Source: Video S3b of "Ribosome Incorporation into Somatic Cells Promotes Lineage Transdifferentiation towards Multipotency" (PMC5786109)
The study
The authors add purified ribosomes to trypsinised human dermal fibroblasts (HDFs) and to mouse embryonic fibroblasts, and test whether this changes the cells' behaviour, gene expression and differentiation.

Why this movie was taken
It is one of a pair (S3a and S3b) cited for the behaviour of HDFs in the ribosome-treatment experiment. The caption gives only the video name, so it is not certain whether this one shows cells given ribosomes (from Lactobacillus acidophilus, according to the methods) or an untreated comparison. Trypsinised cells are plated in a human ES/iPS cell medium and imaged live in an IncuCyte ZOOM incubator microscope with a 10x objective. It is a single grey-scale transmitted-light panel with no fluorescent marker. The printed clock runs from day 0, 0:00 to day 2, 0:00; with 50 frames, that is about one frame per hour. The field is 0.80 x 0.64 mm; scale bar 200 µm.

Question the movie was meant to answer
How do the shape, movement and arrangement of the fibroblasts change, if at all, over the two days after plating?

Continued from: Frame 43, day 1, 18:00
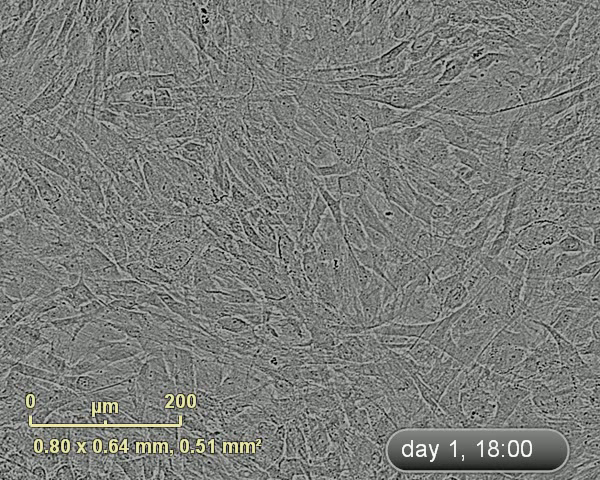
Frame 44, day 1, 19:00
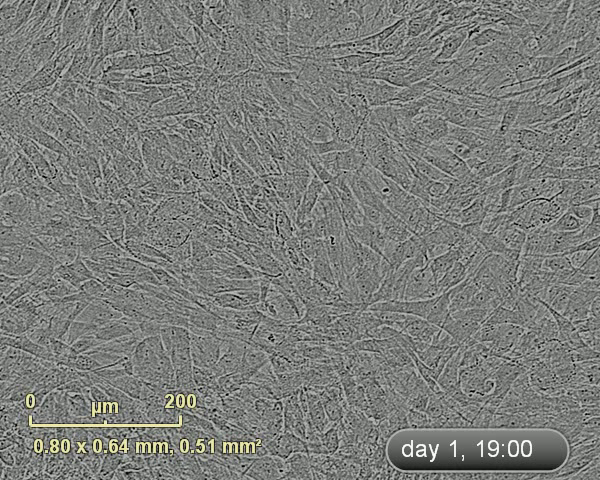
The fibroblasts hold their confluent sheet while individual cells reshape their edges within it. Three granular bodies shift together by about 30 µm and keep their spacing, so this is field displacement, and crawling remains restricted.

The triangular cell above the recent division site keeps its upper point in place. The point and sides look softer than an hour ago, but so does much of the sheet, so this gives no sign that it released its adhesion; steady actomyosin tension between fixed corners still fits. Near the lower centre, a cell that was mostly a small beaded patch now has a sharply curved, blunt margin, and a curled edge has appeared inside the beaded outline at lower right. Both could be thickened lamellae or ruffles, built by Rac-driven actin where neighbours block flat advance, but they could also be cells starting to retract.

No rounded cell with a dark bar, no daughter pair and no compact cluster is clear.

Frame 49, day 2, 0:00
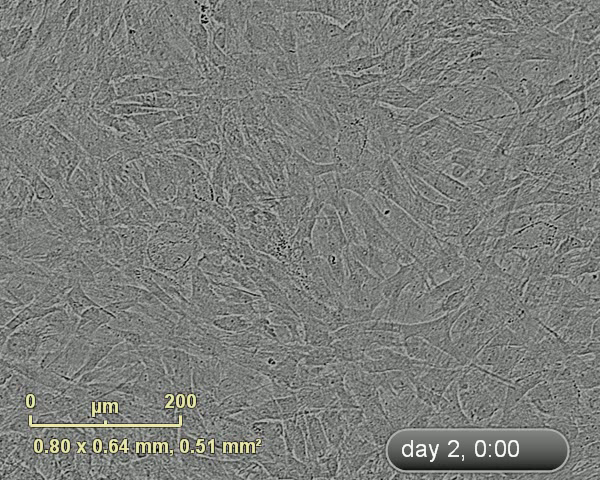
The fibroblasts end the two days as a confluent, locally aligned sheet in which cells still reshape but hardly travel. Three granular bodies keep their spacing to within about 5 µm. The field's shift of about 70 µm largely reverses an hour later, so it is not migration. Crowding and firm adhesions probably restrain crawling, and the ridged bundle of slender cells on the left holds its course.

Next to two of these bodies, smooth arched margins emerge by 23:00, where streaks radiated before. They may be lamellae advancing over or under neighbours. The curled edge at lower right has gone, favouring a transient ruffle over lasting retraction. A beaded loop left of centre, which had kept its place since day 0, is clear at 22:00 and breaks into scattered grains from 23:00, while the oval nearby persists; vesicle redistribution or debris break-up would fit.

No new mitosis is clear, but brief divisions could be missed, so arrest is unproven. No compact clusters have formed: the fibroblasts attached, spread and divided as untreated fibroblasts normally do, although the movie alone does not state its treatment.

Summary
Trypsin releases fibroblasts from their matrix, and cortical tension rounds them; integrin adhesion and actin-driven protrusion then normally flatten them. Here, mostly round, unspread cells at day 0, 0:00 began spreading within an hour and were mostly flat by 2:00. They spread largely where they landed. At 5:00 open gaps remained, bordered by concave edges that suggest actomyosin tension between firm adhesions. Thin lamellae covered most of these gaps by 8:00, and the last clear opening closed between 12:00 and 14:00.

Cells continued to rearrange, judging from debris shifting up to about 45 µm in six hours, but progressively less. No mitosis was clear until day 1, 2:00, when at least three rounded cells appeared with dark bars, probably metaphase plates. Rounded cells or daughter-like pairs then stood in nearly every hourly frame to 12:00, with one more likely division at 17:00. The movie ended at day 2, 0:00 with a locally aligned sheet and no compact clusters.

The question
The movie answers the descriptive question clearly for shape and arrangement, and partly for movement. Fibroblasts go from spheres (day 0, 0:00) to polygons and spindles around gaps (5:00), then to a confluent sheet (from about 14:00) with local alignment but no common direction (day 1, 15:00; day 2, 0:00). Movement is only partly answered: hourly frames and shared field shifts of up to about 120 µm prevent tracking of single cells. Once those shifts are removed, the correlation between successive frames climbs from about 0.16 at day 0, 8:00 to about 0.5 by day 1, 12:00 and then levels off, so the sheet settles gradually.

The companion movie S3a behaves in the opposite way: its cells stay mostly rounded, gather from about 2:00 and form compact clusters, the largest about 130 µm across by day 2, on otherwise bare substrate. Ribosome-treated mouse adult fibroblasts cluster within 6 hours while untreated ones attach and proliferate without clustering, and human dermal fibroblasts are also reported to cluster with ribosomes (PMC11240311). S3b therefore probably shows the untreated comparison. This is an inference, because the caption does not label it, and one field of each condition cannot measure the size of the effect.

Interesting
Beaded outlines appear by day 0, 11:00 and several hold nearly the same place for over a day, one to the end. The central one lengthens from about 45 to 60 µm, and some enclose nucleolus-like spots. This moderately favours vesicles or lipid droplets around the nucleus of a stationary cell over debris at cell borders, although focus alters their clarity. Confocal imaging with nuclear, membrane, lysosome and lipid dyes would decide.

Mitoses form a loose wave: none clear in the first 25 hours, frequent from day 1, 2:00 to 12:00, then one likely division in the last 12 hours. Detachment and replating may have held cells in G1 and released them roughly together, and crowding may have ended the wave. Confidence is moderate for the pattern, which comes from one field, and low for the cause. Counting mitoses across many fields with a FUCCI reporter or EdU pulses, at several densities, would test it.

The sheet settles before divisions become frequent: spacing between two central granular bodies changes by about 50 µm from day 0, 14:00 to day 1, 1:00, but by less than 20 µm over the following 23 hours. Crowding may restrain crawling before it stops proliferation. I am moderately sure of the slowing and unsure of the cause, since debris need not follow the cells beneath it. Tracking labelled nuclei at several plating densities, with frames every few minutes, would separate density from time since plating.

